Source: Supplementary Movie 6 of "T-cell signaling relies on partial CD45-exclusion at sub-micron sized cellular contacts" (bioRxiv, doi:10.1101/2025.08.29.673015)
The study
The authors film primary human CD8+ T cells as they meet living tumour cells, and study the contacts formed and early T-cell signalling (2025 preprint; title omitted because it states a result).

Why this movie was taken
It is one of a set comparing target cells with or without the adhesion ligand ICAM-1, and with or without a T-cell receptor (TCR) ligand. Here a T cell is added onto a monolayer of human U-2 OS osteosarcoma cells that express ICAM-1 and present the ImmTAC N-Med, a bispecific protein used as a TCR ligand, at low density (about 1 per µm²).

What is shown: four panels, left to right: CD58, CD45, overlay (CD58 cyan, CD45 magenta) and brightfield. CD58-HaloTag (JF549 dye) is on the U-2 OS cells; CD58 binds CD2 on T cells, and the authors use its local accumulation to mark close contacts. CD45 (SiR-labelled antibody) marks the T-cell surface. Epifluorescence widefield, maximum-intensity projection of a focal stack (17 planes, 200 nm apart), one stack every 20 s; clock in min:s, 00:00 to 16:40. Scale bar 5 µm.

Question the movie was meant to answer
How do the T cell and the CD58 signal beneath it change over time when the target presents both ICAM-1 and a TCR ligand?

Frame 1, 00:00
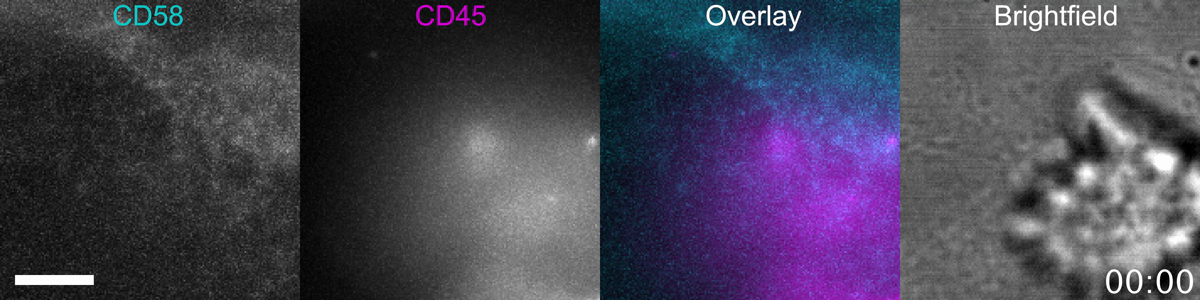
The T cell has reached the U-2 OS monolayer but has not yet built a detectable close contact. CD58 on the tumour cell is dim and finely grained, with no accumulation under the T cell. The step in its level probably reflects a boundary between neighbouring cells or a membrane fold. CD45 is mostly a broad haze, as expected if most of the T-cell surface still lies above the imaged planes; one brighter patch near its margin may be a protrusion reaching down. Brightfield shows a rounded, knobbly body with a longer projection, so the cell has not flattened.

T cells normally probe through such microvilli and ruffles, because the bulky glycocalyx, including the large phosphatase CD45, keeps the membranes apart. Where a tip gets close enough, CD2 binds CD58, which diffuses in and is trapped; the short CD2–CD58 pair holds a gap of about 14 nm, suited to TCR engagement and tending to exclude CD45. LFA-1 binding to ICAM-1 adds adhesion and couples to actin, and TCR signalling can strengthen that binding.

With ICAM-1 and sparse N-Med both present, the experiment asks whether CD58 gathers into close contacts, how these grow or reorganise, and whether the T cell stops and spreads.

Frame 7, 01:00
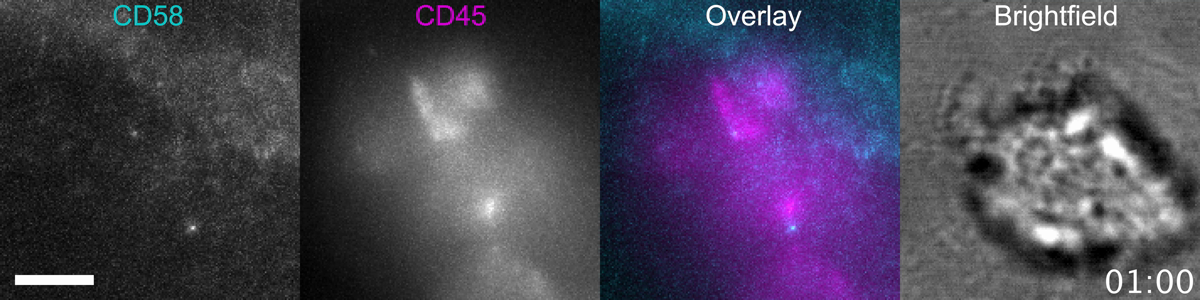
The T cell is probing the tumour surface with protrusions that differ in lifetime, and may just be making its first close contacts. Its body has advanced about 3 µm, and the long projection has shortened into a broader, more compact outline, so it is still crawling. The first CD45-rich patch is gone by 00:20, as expected of a withdrawn protrusion. A lower one, first seen at 00:20, shifts by almost 2 µm and then holds its place from 00:40. An upper one, first seen at 00:40, has by 01:00 become a sharp, bent ridge a few micrometres long, probably a membrane fold or ruffle pushed down into the imaged planes by actin.

CD58 now shows one bright, diffraction-sized punctum about 1 µm from the lower patch, where a protrusion has stayed longest, and a fainter one at the ridge's edge. These could be sites where CD2 has begun trapping CD58. Seen only at this moment, they could also be CD58-containing vesicles; persistence or growth would decide. CD45 exclusion cannot be judged at this size. The CD58 step stays put as the T cell moves, so it belongs to the monolayer.

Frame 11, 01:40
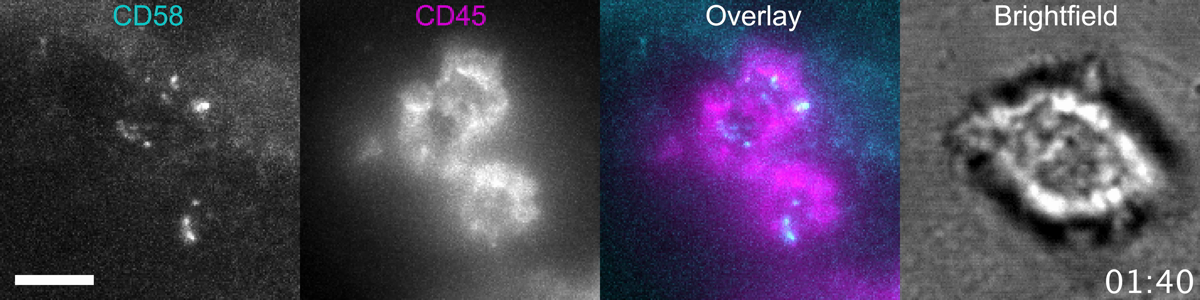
The T cell has moved from probing to attaching, pressing two regions of its membrane onto the tumour cell and seeding several close contacts within them. The lower CD58 punctum has stayed in place since 01:00, brightened, and lengthened to about 1.5 µm. That favours CD2 trapping diffusing CD58 over the vesicle alternative. New clusters have formed under the upper region, while the spot at the old ridge brightened and then gave way to an arc of fainter grains, so contacts are also reorganising. One punctum away from these regions lasted only a single stack.

The CD45-rich ridge has widened through a horseshoe into a ragged patch about 7 µm across, and the small lower spot has grown to about 5 µm; the two now meet. Actin-driven spreading, probably aided by LFA-1–ICAM-1, would explain this, with the body barely moving. The patches have dimmer interiors, but CD58 does not fill them, so ruffled margins explain this better than broad CD45 exclusion. TCR triggering cannot be read here.

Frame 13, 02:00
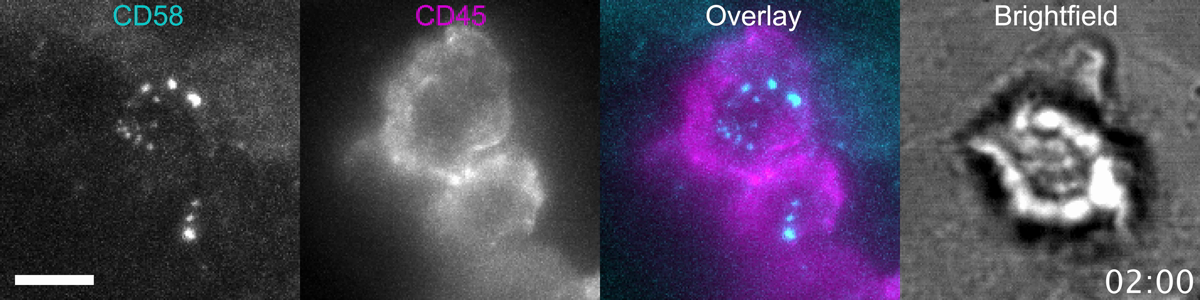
The T cell is spreading a thin lamella over the tumour cell and consolidating its scattered contacts into discrete CD2–CD58 clusters. The upper CD45-labelled region has grown from about 7 to 9 µm and its ragged margin has smoothed into a continuous rim; the lower region has changed similarly. In brightfield a thin sheet now reaches past the compact body, whose right side has drawn in. Actin-driven spreading, probably anchored by LFA-1–ICAM-1, fits this better than crawling.

CD58 sites stay roughly where they were seeded but become rounder and mostly brighter, forming a broken ring about 5 µm across. The lower streak has resolved into a short row of spots. This persistence supports continued CD2 capture of diffusing CD58, with actin perhaps gathering bonds into clusters.

Most clusters lie inside the CD45-rich rim, yet the dim interior extends well beyond them. Local exclusion may contribute, but the thickness and height of the ruffled edge could also produce this pattern.

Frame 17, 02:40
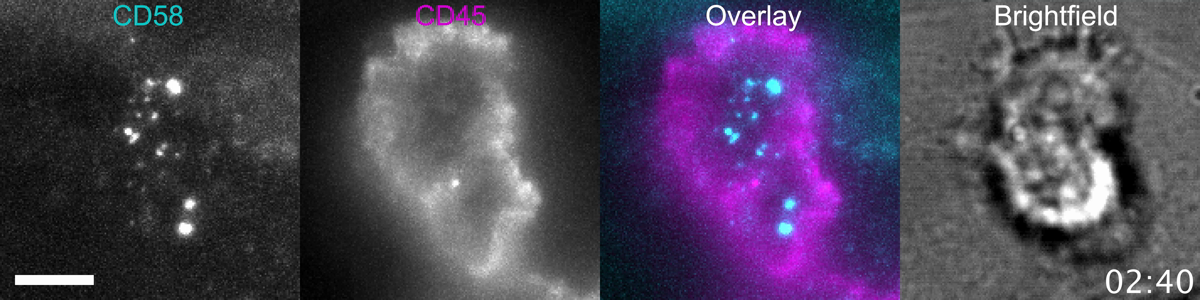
The T cell has joined its two attachment regions into one broad footprint, and neighbouring CD2–CD58 contacts are merging. At 02:20 a CD45-rich fold still separated the regions. By 02:40 most of it has gone, leaving a bright spot at the old junction, and one scalloped rim encloses roughly 11 × 16 µm. The refractile edge of the body has faded on the upper side and the projection there has been lost in the spreading sheet, so that end is flattening first. Actin-driven lamellar advance, probably supported by LFA-1–ICAM-1, would explain this.

The two brightest upper CD58 clusters approached by about 1 µm within 20 s, then became one larger spot, and the lower row of three became two round ones. This suggests that bonds are being gathered, probably by actin flow or by coalescence of small contacts. New faint puncta show that seeding continues.

The tumour surface responds too: diffuse CD58 beside the upper contacts has dimmed by over a quarter since 02:00, against under a tenth farther off, and the CD58 step is receding there under the T cell. The clusters may be draining free CD58 from around them, or the spreading cell may have shifted or pressed down the tumour membrane.

The outer membrane has advanced much faster than CD58 has spread, so the dim CD45 interior still cannot be equated with close contact.

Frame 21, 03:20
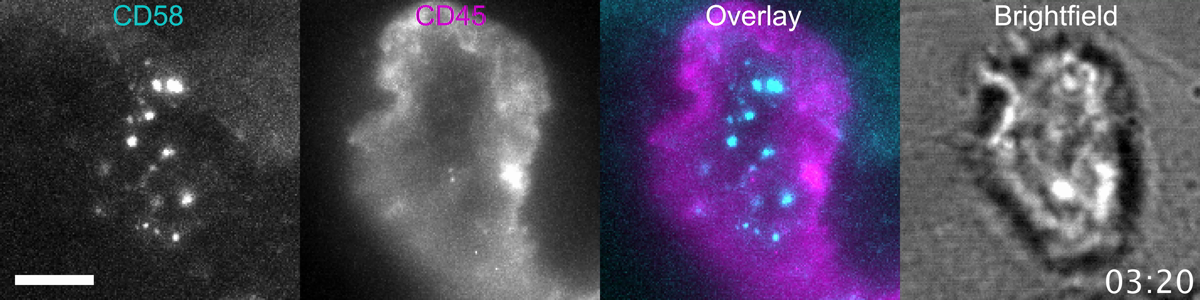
The T cell is still flattening, but its edge now remodels unevenly instead of advancing on all sides. One upper flank pushed out about 2.5 µm over 40 s while the opposite flank buckled inward, where brightfield shows a curled, refractile fold. The refractile crescent around the lower body has weakened, so that end is flattening too. Competing actin protrusion and local contraction would explain this. A CD45-rich edge fold has condensed into a bright patch about 2 µm wide with no matching CD58, so it is more likely bunched or folded membrane than close contact.

CD2–CD58 contacts persist but are not simply converging. In the upper group a close pair became one spot and another cluster brightened and drew toward the largest; the lower pair moved apart and its outer member dimmed. New puncta and hazier patches appeared around the lower group, suggesting continued seeding alongside local exchange or loss of bonds.

The dim CD45 zone has narrowed, leaving the lower CD58 clusters outside it, further evidence that it does not map close contact.

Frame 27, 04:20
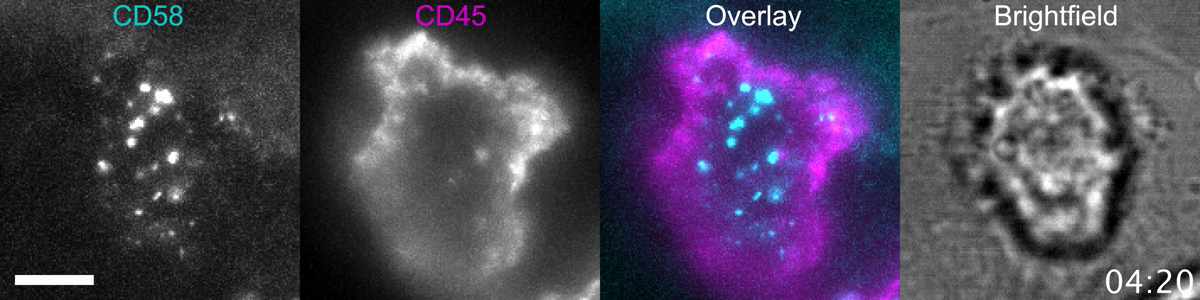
The T cell has switched from spreading outward to cycling its lamella, pulling the edge back and then pushing it out again. On the upper flank that had advanced, the sheet collapsed by 04:00 into a thick CD45-rich rim. By 04:20 a ruffled lobe had pushed about 1.5 µm beyond that rim, while the top edge stayed withdrawn. The bright CD45 patch drew out into an inward ridge and left a spot behind, supporting the folded-membrane reading. Alternating actin protrusion and myosin- or flow-driven retraction probably drives this.

CD58 contacts are less disturbed than the edge. In the upper group, neighbours tightened into a chain and some fused, and a hazy patch on the opposite flank condensed into a punctum. The largest lower cluster drifted inward, dimmed and fragmented. New CD58 grains at the lobe have lasted since 03:40, so the moving edge probably seeds contacts, although they lie near the CD58 step, where tumour-membrane folding could contribute. They overlap CD45-bright membrane, leaving exclusion unresolved at this scale.

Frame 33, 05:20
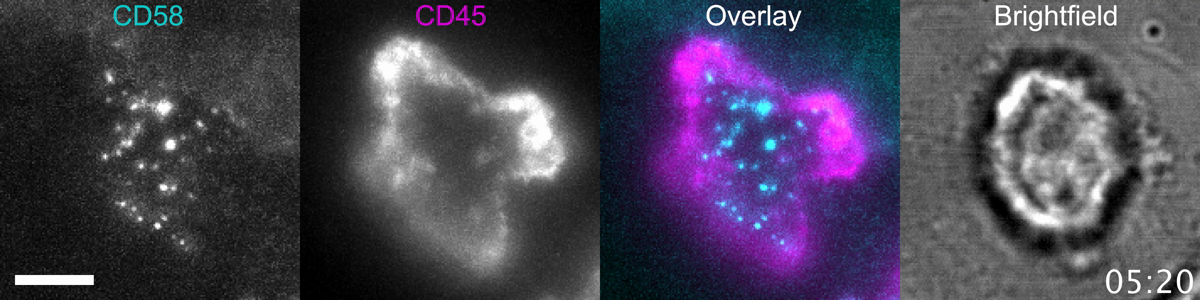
The T cell is narrowing its lamella into two persistent ruffling lobes while the edge between and beside them draws in. By 04:40 the lobes were distinct; they then thickened and became CD45-brighter, while the notch beside the flank lobe deepened by 2–3 µm. In brightfield the opposite flank has lost its ruffled fringe and the body's refractile rim has become smoother and more complete, so the earlier flattening has stalled or partly reversed. Localised actin protrusion against actomyosin tension would explain this. A CD45-bright ring about 1 µm across in one lobe lacks matching CD58, so it is probably a folded ruffle or cup.

The CD2–CD58 contacts are becoming more numerous, from about 25 to just over 30, but mostly smaller. The largest upper cluster persists, while the chain beside it has broken up and a row of small puncta has appeared in the lower region. Puncta have also appeared under the upper lobe since 04:40, and one there has brightened, so that lobe too is seeding contacts. CD58 grains at the flank lobe brightened, then dimmed as puncta appeared closer to the centre. Inward transport is possible, but so are loss and reseeding. Clearly, contact assembly has not become steady convergence.

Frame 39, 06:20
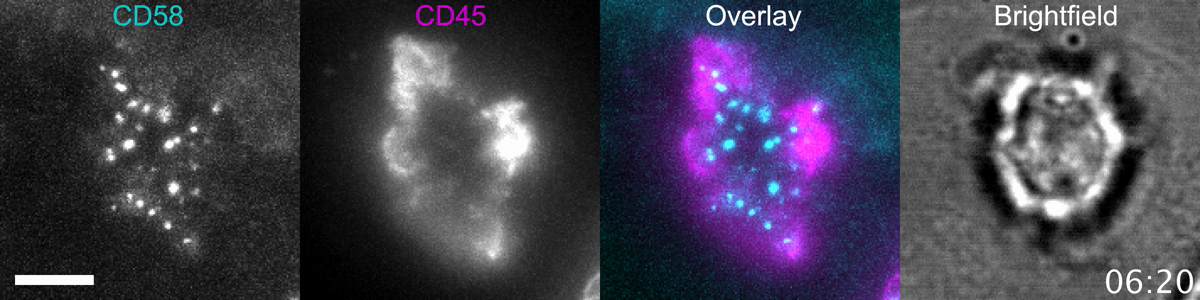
The T cell is pulling in its lamella while most CD2–CD58 contacts beneath it hold. The flank lobe's outer edge withdrew about 2 µm, more than half of that in the last 20 s, and its ruffles collapsed into one dense CD45-bright mass. The small CD45 ring there was gone by 05:40, which fits a transient ruffle or cup. The upper lobe pushed out briefly, then narrowed, and the opposite flank also drew in. In brightfield the body looks smaller, with a thicker refractile rim, so the cell is probably rounding partly under actomyosin tension.

Most CD58 clusters did not follow the edge. A central cluster stayed in place, a lower one brightened while moving only about 0.6 µm, and grains on the opposite side condensed into a bright spot. The formerly largest upper cluster instead dimmed and spread, while the puncta under the upper lobe brightened into a row. Local bond gathering and turnover therefore continue without convergence, and these anchored contacts probably help keep the T cell attached as its lamella retracts.

A curved CD45-bright edge at the corner of the field, refractile in brightfield, shows that a second T cell lies close by.

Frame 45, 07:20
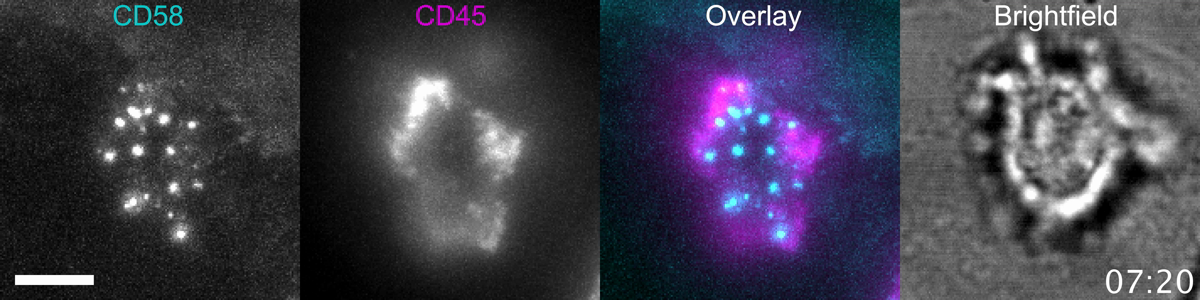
The T cell is withdrawing its upper lobe while its CD2–CD58 contacts compact into fewer, rounder clusters. The lobe held its reach until 06:40, then lost about 2.5 µm, mostly in the last 20 s, collapsing into a dense CD45-rich arch. The flank lobe's dense mass instead reopened into a ruffled sheet before drawing in slightly, which supports the folded-membrane reading.

CD58 puncta beneath the upper lobe shifted about 1–2 µm inward and bunched together, starting before the edge collapsed. Retrograde actin flow could drag the bonds, although loss outside and capture inside could look similar. A central pair became one spot, several lower puncta disappeared and an outer lower cluster brightened, while another barely moved, so gathering is local.

The rounding suggested at 06:20 did not continue: brightfield shows knobs on the upper rim and a flank protrusion several micrometres beyond the sharp CD45 footprint. These are probably blebs or ruffles lifted off the tumour surface, since they lack matching CD58.

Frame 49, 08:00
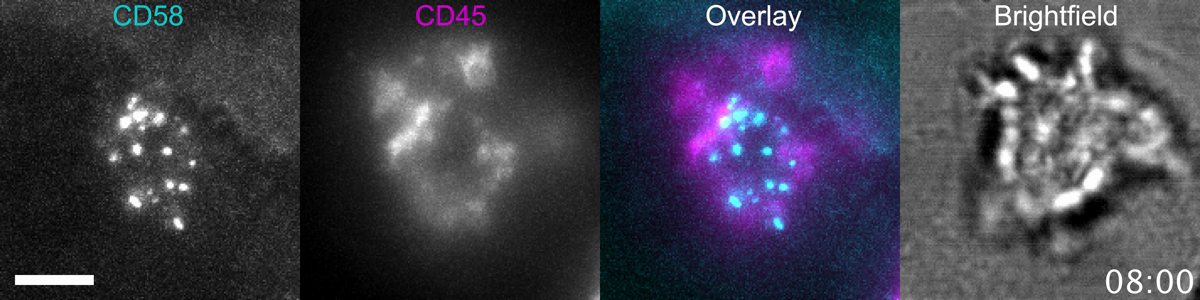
The T cell is drawing its contact area inward while sending new protrusions out past its upper edge. Since 07:20, the dense CD45-rich arch there has withdrawn almost 2 µm and straightened into an oblique ridge. Two CD45-rich patches appeared separately beyond it by 07:40 and widened to 2–3 µm. They match the knobs and spikes on the brightfield rim, so these are probably the raised ruffles or blebs suggested earlier, now reaching down into the imaged planes. Neither has gathered CD58, so no close contact is detectable there yet.

The CD2–CD58 contacts now show more coordinated movement. The lowest cluster, a lower flank punctum and the upper puncta all shifted inward by about 0.5–1 µm, as the lower CD45 edge also drew in, whereas the central pair barely moved. Roughly 10–25 nm/s would suit drag by retrograde actin flow, strongest near the edge. This tempers my 07:20 view that gathering is only local, although a flank punctum also brightened in place.

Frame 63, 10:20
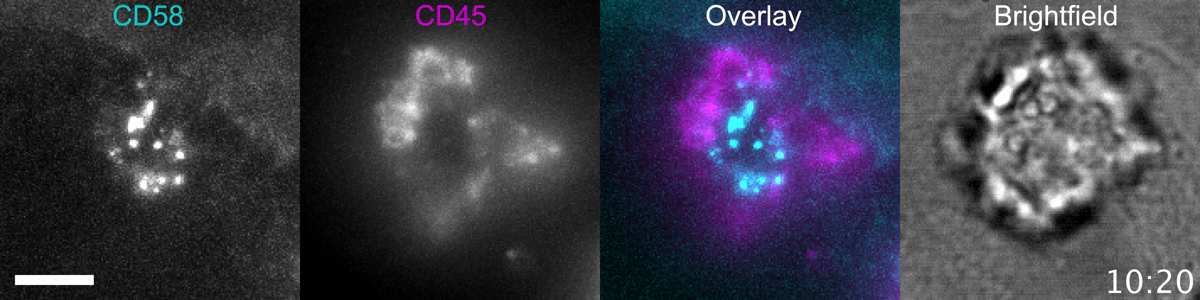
The T cell is gathering its CD2–CD58 contacts into a smaller central array while ruffling continues around it. The lowest CD58 cluster moved inward about 2.5 µm by 10:00, near 20 nm/s, and now lies in a compact row with its neighbours, which strengthens the retrograde-flow reading. The central pair persists, closing from about 2.0 to 1.5 µm apart. Not everything converges: the upper cluster fused by 08:40 and has since barely moved, while its neighbour drifted about 1 µm sideways and outward and by 10:00 had joined it in a streak about 2 µm long. Contacts are therefore also bridging locally, perhaps drawn toward the upper ruffles.

The lower CD45 rim blurred into haze where brightfield shows a lobe bulging out from 08:20 to 09:40, so that membrane had probably lifted. The upper patches joined the old ridge into a ruffled arc. By 10:00 a triangular lobe had spread on the right flank with no strong CD58. Faint CD58 puncta under the upper lobe suggest that new contacts are now forming there.

In brightfield the body has become rounder, and ring-like bodies about 1 µm wide appeared near the upper contacts. They may be vacuoles or granules, but a focus shift could also reveal them, so granule polarisation cannot be inferred.

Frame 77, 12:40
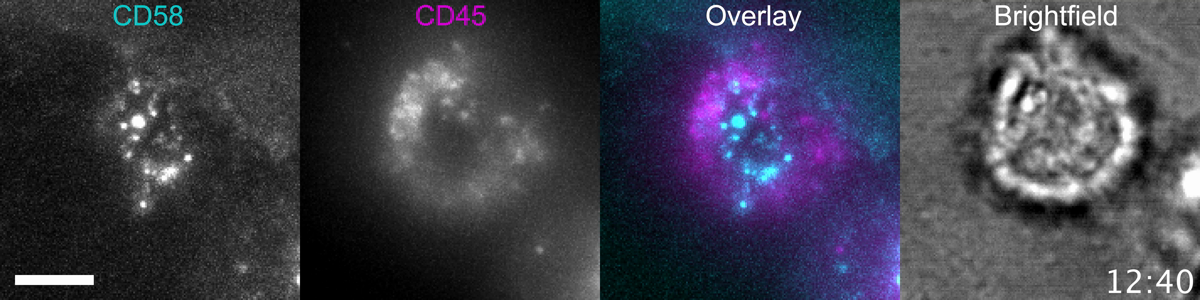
The T cell is withdrawing its lobes and rounding into a compact body, while its CD2–CD58 contacts stay and keep rearranging. In brightfield the right spike drew back about 1.5 µm, mostly by 11:20, leaving a nearly continuous refractile rim; the CD45-rich lobe beneath it drew in by a similar distance, mostly afterwards. The CD45-rich arc and lobe lose their sharp ruffles and become a grainy, somewhat dimmer ring, probably because protrusion has subsided and membrane has lifted, with some bleaching possible. Actomyosin tension would explain this.

The upper CD58 streak broke into a chain by 11:00 and its outer end faded by 12:20, leaving the main cluster bright and almost in place, so the bridge was temporary. The central pair has become hard to follow and several small puncta have appeared. A contact first seen faintly below the lower row at 10:40 brightened and now lies about 2 µm from it, lengthening the array. The compaction noted at 10:20 therefore did not continue; gathering coexists with new seeding.

From 11:20 a refractile object enters alongside, and CD45 haze rises at that side of the field, so a second T cell is probably arriving, perhaps the one glimpsed earlier. CD58 there has brightened since about 12:00, with one small punctum by 12:20, so it may already be making its first close contacts.

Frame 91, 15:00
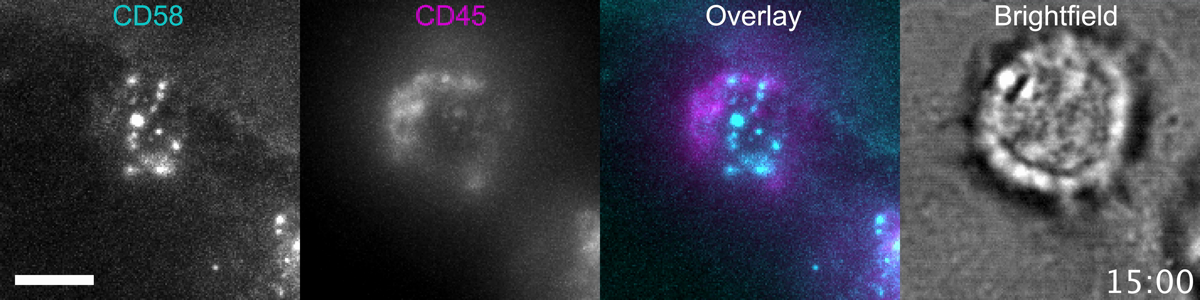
The T cell is holding a compact, attached state: its outer lamella keeps receding while a smaller array of CD2–CD58 contacts persists. The CD45-labelled right flank flared briefly at 13:00, then dimmed and drew in by about 3 µm, leaving a thin rim mainly along the upper and left sides. A spike reached from the lower body around 13:40–14:00 and was gone by 14:40, so protrusion continues only locally.

The largest CD58 cluster stayed in place, probably absorbing a close neighbour. The outlying lower contact faded by 13:40, and the array's lower limit now lies about 2 µm further inward, through bond loss, inward drag or both. A short row of puncta appeared under the upper right by 14:40, so seeding continues during retraction.

Beside this cell, CD58 puncta multiplied abruptly at 13:40 where CD45 label had gathered, and brightened up to 15:00. The highly refractile object had left that spot by 14:20 while both signals remained, so it was not their source. A second T cell, flatter and only partly in the field, is the better explanation and is apparently forming its own close contacts.

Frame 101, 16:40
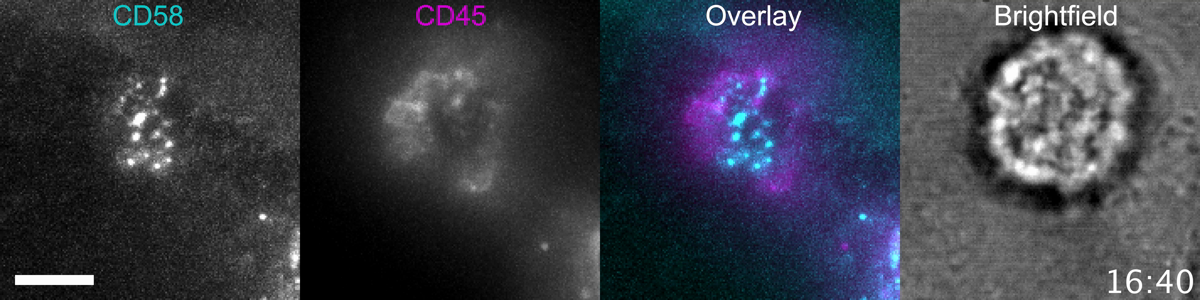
The T cell ends the movie rounded but still attached, holding a persistent array of separate CD2–CD58 contacts. The largest cluster hardly moves and only lengthens slightly, while the lower row shifts inward by up to 0.5 µm and the haze beside it resolves into discrete puncta. Upper-right contacts persist as upper-left ones weaken. Local bond gathering and exchange, probably aided by residual actin flow, fit this better than collapse into one central cluster.

The CD45-rich edge keeps ruffling, and a small curved fold forms at its lower end by 16:20. Much of the array now lies inside a CD45-dim centre, which is compatible with exclusion, but upper puncta still overlap the rim and lifted membrane could contribute. The brightfield body becomes rounder and knobblier.

The second cell's brightfield outline leaves the field by 16:00, and its CD58-bright area falls by about a third, with its inner contacts fading. Other contacts stay bright at the field edge, and a new bright punctum shows at 16:40, so it is exchanging contacts rather than detaching. The first cell's attachment is sustained for minutes, but this movie cannot show TCR signalling or separate ICAM-1's contribution.

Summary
The T cell probes the tumour cell with actin-driven protrusions. Where the membranes come close enough, CD2 probably traps diffusing CD58, marking a close contact. At 00:00 no CD58 had accumulated. The first lasting punctum appeared at 01:00, beside the protrusion that had stayed longest, and by 01:40 several contacts had formed within two attachment regions. These regions joined by 02:40 into a CD45-rimmed footprint of about 11 × 16 µm, probably through lamellar spreading supported by LFA-1–ICAM-1. Diffuse CD58 on the tumour surface beside the contacts fell as they grew. From about 03:20 the edge cycled between protrusion and retraction, forming two ruffling lobes by 05:20. The lamella then largely withdrew and the body rounded, while contacts kept forming, merging, splitting and disappearing. Some moved inward, and by 10:20 the CD58 array had shortened from about 11 to 7 µm. At 16:40 the rounded T cell still held a roughly 6 µm array of discrete clusters. A second T cell arrived alongside late in the movie and formed its own contacts. Actin flow and actomyosin tension plausibly drive the remodelling, but neither was imaged.

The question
With ICAM-1 and sparse N-Med, the T cell stopped, spread within about three minutes, then retracted and rounded without detaching. CD58 changed from no accumulation (00:00) to about 15 scattered clusters (02:00–02:40), more than 30 mostly smaller contacts (05:20–06:00), and a compact array of about 15 (10:20) that persisted to 16:40. Clustered CD58 signal peaked between 04:40 and 07:20, fell by about a third by 08:40, then stayed nearly level; saturation of the brightest clusters makes this approximate. The array did not collapse into one central cluster.

The order resembles the searching, scanning, spreading and contracting stages described on lipid bilayers, where calcium signalling marks the onset of spreading and removing ICAM-1 greatly reduces the later footprint [PMC10036606]. That makes TCR triggering around 01:20–02:40 a reasonable guess here, but signalling is not reported. In companion movies, a T cell on ICAM-1 targets without N-Med stays round over many small contacts, while one on N-Med targets without added ICAM-1 ruffles and shifts over few. These single cells fit a role for the TCR ligand in spreading and for ICAM-1 in contact number, but do not establish either. CD45 exclusion remains unresolved because out-of-focus, folded or lifted membrane also affects its signal.

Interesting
1. CD2–CD58 contacts persist while the surrounding lamella retracts (05:20–16:40). They may anchor the cell independently of spreading. Persistence is clear; an anchoring role is a guess. Blocking CD2 or CD58 after spreading, while measuring detachment under flow, would test it.

2. Outer clusters moved inward at roughly 10–25 nm/s (07:20–10:00), while central ones barely moved and one upper cluster drifted outward. Retrograde actin flow loosely coupled to CD2 could explain the inward part: flow averages about 88 nm/s in Jurkat synapses and slows toward the centre [PMC2912367]. Confidence is moderate, since loss and reseeding can mimic transport. Faster imaging with an actin reporter, acute actin or myosin inhibition, and CD2 tail mutants would help.

3. The contacts stay multifocal, despite local fusion. Tumour-surface topography, glycocalyx or actin linkage might prevent complete coalescence. The pattern is clear, its cause uncertain. FRAP of CD58, tumour-membrane imaging and glycocalyx trimming could separate these explanations; a calcium reporter could show whether signalling tracks cluster number or total CD58.

